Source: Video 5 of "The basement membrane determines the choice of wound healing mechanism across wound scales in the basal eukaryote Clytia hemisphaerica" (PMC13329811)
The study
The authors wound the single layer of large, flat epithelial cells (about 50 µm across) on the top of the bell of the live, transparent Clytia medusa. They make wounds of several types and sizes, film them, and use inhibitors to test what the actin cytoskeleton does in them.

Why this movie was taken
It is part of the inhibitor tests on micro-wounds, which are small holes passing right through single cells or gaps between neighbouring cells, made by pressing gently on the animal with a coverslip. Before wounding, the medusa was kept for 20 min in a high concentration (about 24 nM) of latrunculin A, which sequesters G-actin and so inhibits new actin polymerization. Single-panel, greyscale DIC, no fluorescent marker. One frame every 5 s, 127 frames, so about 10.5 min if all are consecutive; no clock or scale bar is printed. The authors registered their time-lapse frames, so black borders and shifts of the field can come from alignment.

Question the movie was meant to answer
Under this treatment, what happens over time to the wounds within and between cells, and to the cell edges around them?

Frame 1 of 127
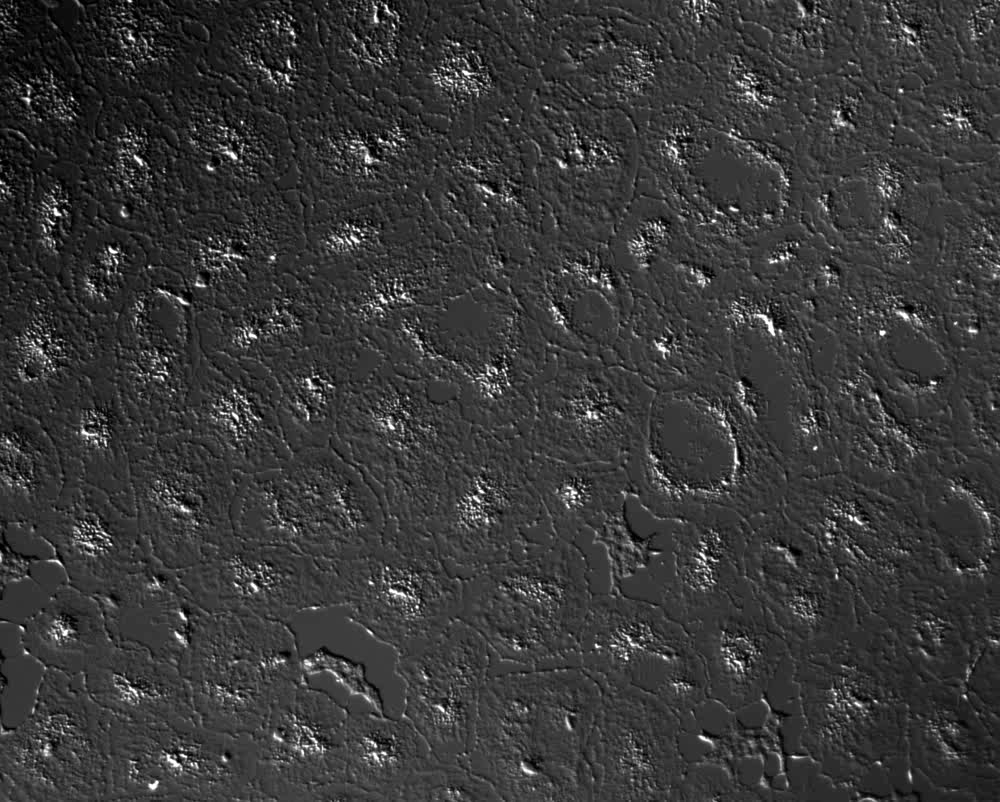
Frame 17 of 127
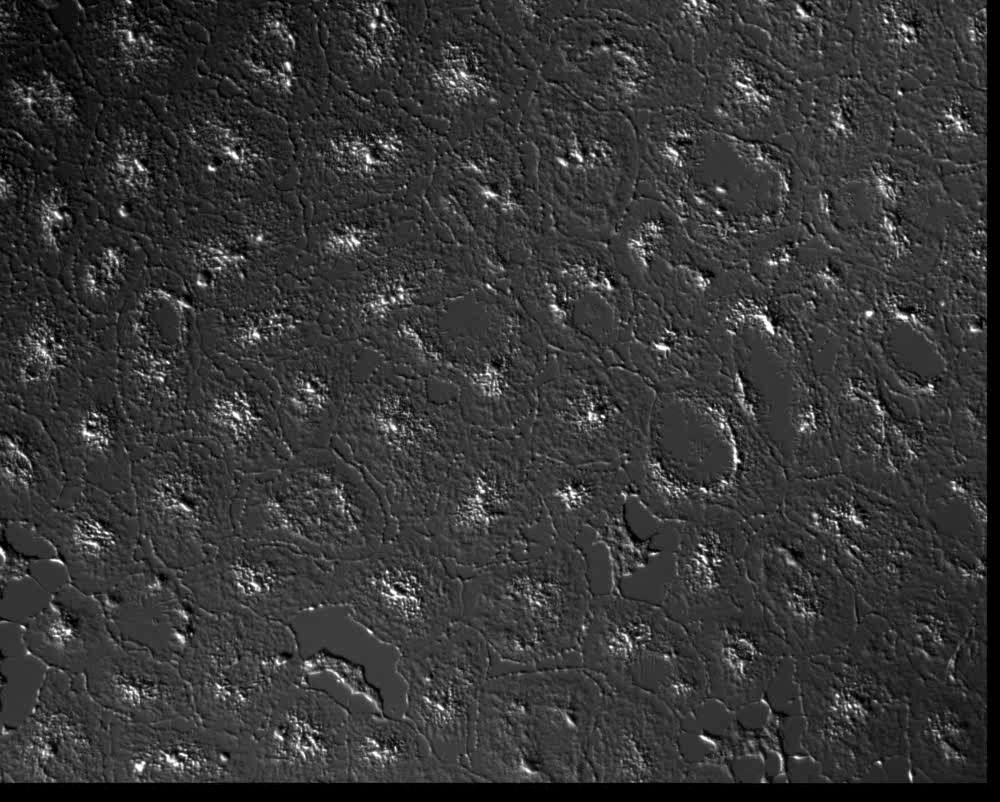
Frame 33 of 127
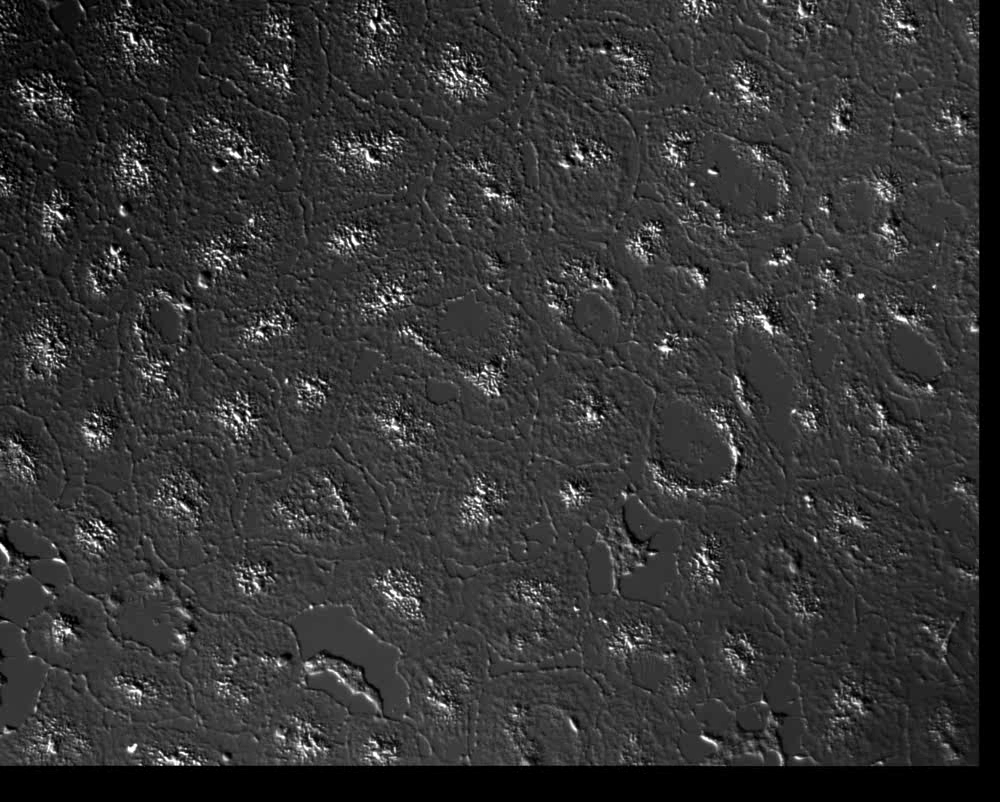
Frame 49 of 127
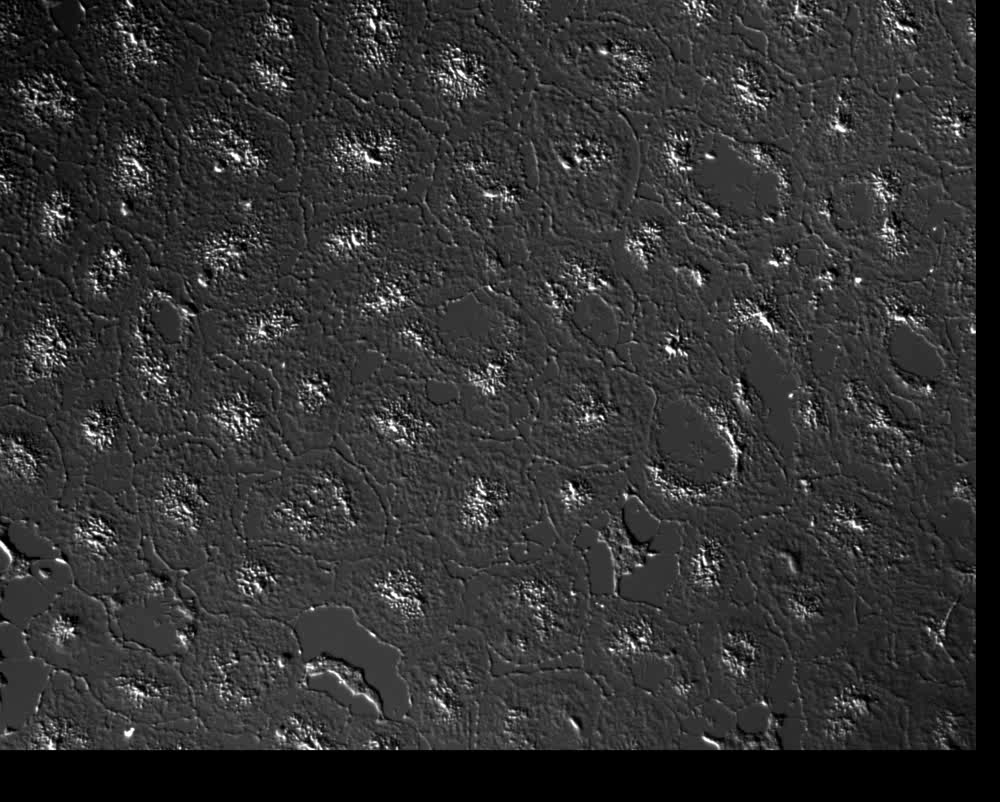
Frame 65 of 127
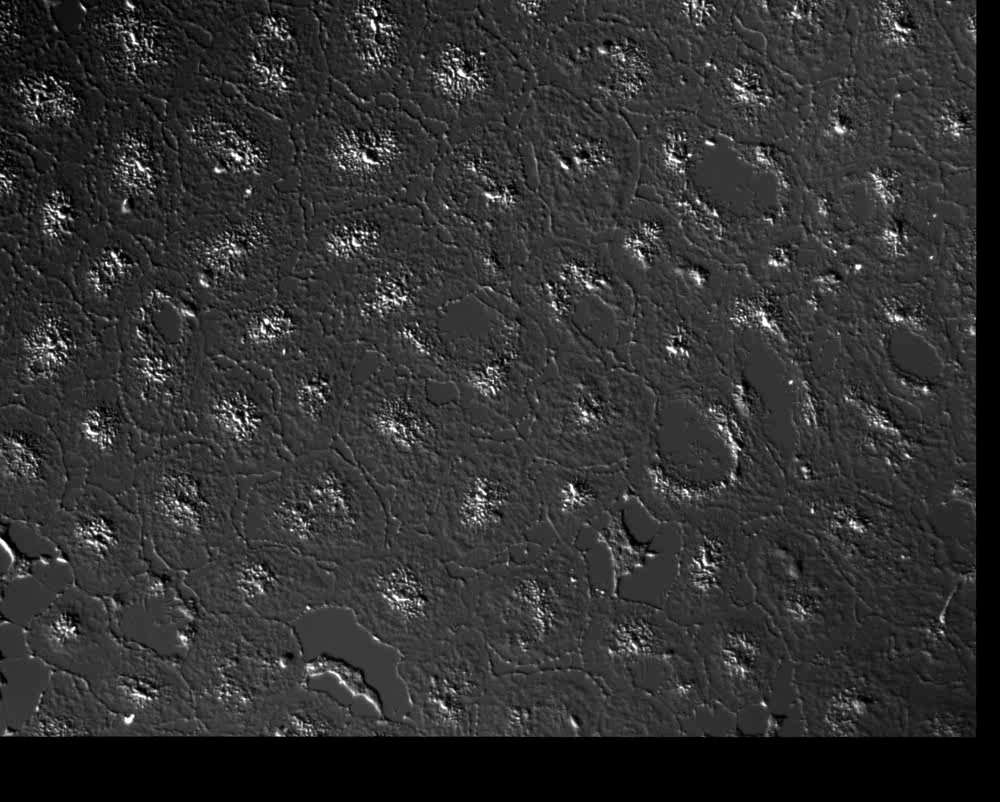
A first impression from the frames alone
Thin partitions between neighbouring gaps rearrange like films in a foam although actin assembly is blocked. Seen: several smooth compartments are separated by very thin, granule-free lines. A small rounded compartment between the upper and middle gaps is distinct in frames 1-22, carries a bright lens-like edge by about 26-40, and is reduced to a tiny lens by about 47-58. The middle gap then bulges into its place with a rounded outline. This departs from the notes, which call this gap stable. Inference: the partitions may be membrane sheets or tethers left between retracted cells, and they may shift or merge under surface tension or residual tension alone. If so, gaps under high latrunculin could enlarge by coalescing without any margin crawling or contracting.

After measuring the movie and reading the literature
A dirt speck mimics a collapsing wound compartment
The small gap between jellyfish cells that seemed to shrink to a bright lens and be replaced by its neighbour does neither; a speck fixed in the camera's view slides across it because the frames were shifted to follow the tissue.

First, what could not be tested: there is no second high-latrunculin movie, no membrane dye, no z-stack and no laser cut, so nothing here measures tension or the make-up of the partitions. The claim kept is narrow: in the 1 compartment reported, the collapse did not happen.

When a Clytia medusa is pressed, its flat cells tear apart but stay joined at intervals, so a row of gaps with thin bridges is the ordinary look of a between-cell wound (Figure 1; untreated Movie S1). With enough latrunculin A to stop actin assembly, the paper reports no lamellipodia, no contraction and no closure (Figure 2).

The first reader thought a small gap shrank to a bright lens and its neighbour bulged into the space, as in a foam. At full resolution the lens is a compact bright and dark speck. It appears over the granular cell, then passes over a partition, the small gap, the next partition and the upper gap. It travels 119 px while the border made by image alignment travels 117 px, and keeps its distance from that border within about 2.5 px; a second speck does the same. With the alignment undone, both specks turn sharp and the tissue blurs. Holding the tissue of frame 3 still and adding only the camera-fixed speck reproduces the lens sequence. Where the speck sits in the light path is unknown.

With the speck subtracted the small gap is present throughout. Its median area during the supposed collapse is 1134 px against 1101 at the start, or 932 against 817 by a second method. A related method does follow a truly closing gap to zero in the cytochalasin B movie.

Some measurements point the other way. Single frames dip to 971 or 764 px where speck residue remains; the middle gap enlarges by about 7-10%; and the partition shifts about 1.5 px towards the small gap. The partition cannot be measured while the speck lies on it, at about frames 25-35. None of this amounts to replacement: the small gap's far wall moves outward by 4.5 px and the partition is still there at the end.

There may be a slow real change, with both gaps opening a little and the upper bridge thinning without breaking. The masks reach their limits and only one cluster was measured, so I do not claim it. The authors themselves call high latrunculin highly destructive to the tissue, so it would be unsurprising.

Verdict: the gaps and partitions are real and ordinary; the rearrangement is an artefact of a fixed speck in a registered movie, and coalescence by surface tension gains no support.

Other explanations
1. Foam-like rearrangement or coalescence under surface tension. For: middle gap enlarges by roughly 7-10% and the partition shifts about 1.5 px towards the small gap. Against: the small gap does not shrink, its far wall moves outward, the partition is present at the end, the lens is camera-fixed. About 1%. No test of tension was possible.
2. A moving cell or debris particle. For: DIC relief and apparent motion. Against: motion equals the registration shift in x and y. About 1%.
3. Focus-dependent bulging of an intact cell. Against: the compartment stays as smooth as neighbouring gaps. No z-stack exists, so not fully excluded. About 1%.
4. A separate real change beside the artefact: slow enlargement of both gaps and thinning of the upper bridge. For: small gap +7% (watershed to frame 85) to +35% (mask to end), far wall out by 4.5 px, upper-partition contrast falling. Against: masks touch their hull limits, compression blocks are visible, residual drift or focus may contribute, 1 cluster only. About 60%, but not the reported event.

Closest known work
Nearest: PMC13329811 (source, opened): same movie, attached intervals between gaps, no closure under high LatA; no moving partitions described. PMC5735930 (opened, passages): same tissue, small wounds closing by crawling and purse string; no partitions under latrunculin in the passages read. PMC11525174 (opened, passages): stretched MDCK monolayers crack along cell interfaces, latrunculin B among the treatments; different system and cause. Further searches gave nothing closer. Nothing is left as new.

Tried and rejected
Gradient watershed leaked into the flat neighbouring cell after about frame 97. An unconstrained smooth mask leaked badly. The hull-limited mask touches its limits late and overlaps the thin partition: it speaks against collapse but does not measure growth exactly. The line-profile width is noisy at frames 55-70 and unusable at 25-35. One control seed failed. Two other gap clusters in the main movie, by eye: no merging; near (620,330) a thin line persists while a small smooth compartment opens beside it. Movie S8 ends with frames of many open gaps, perhaps another scene or re-wounding; not pursued.

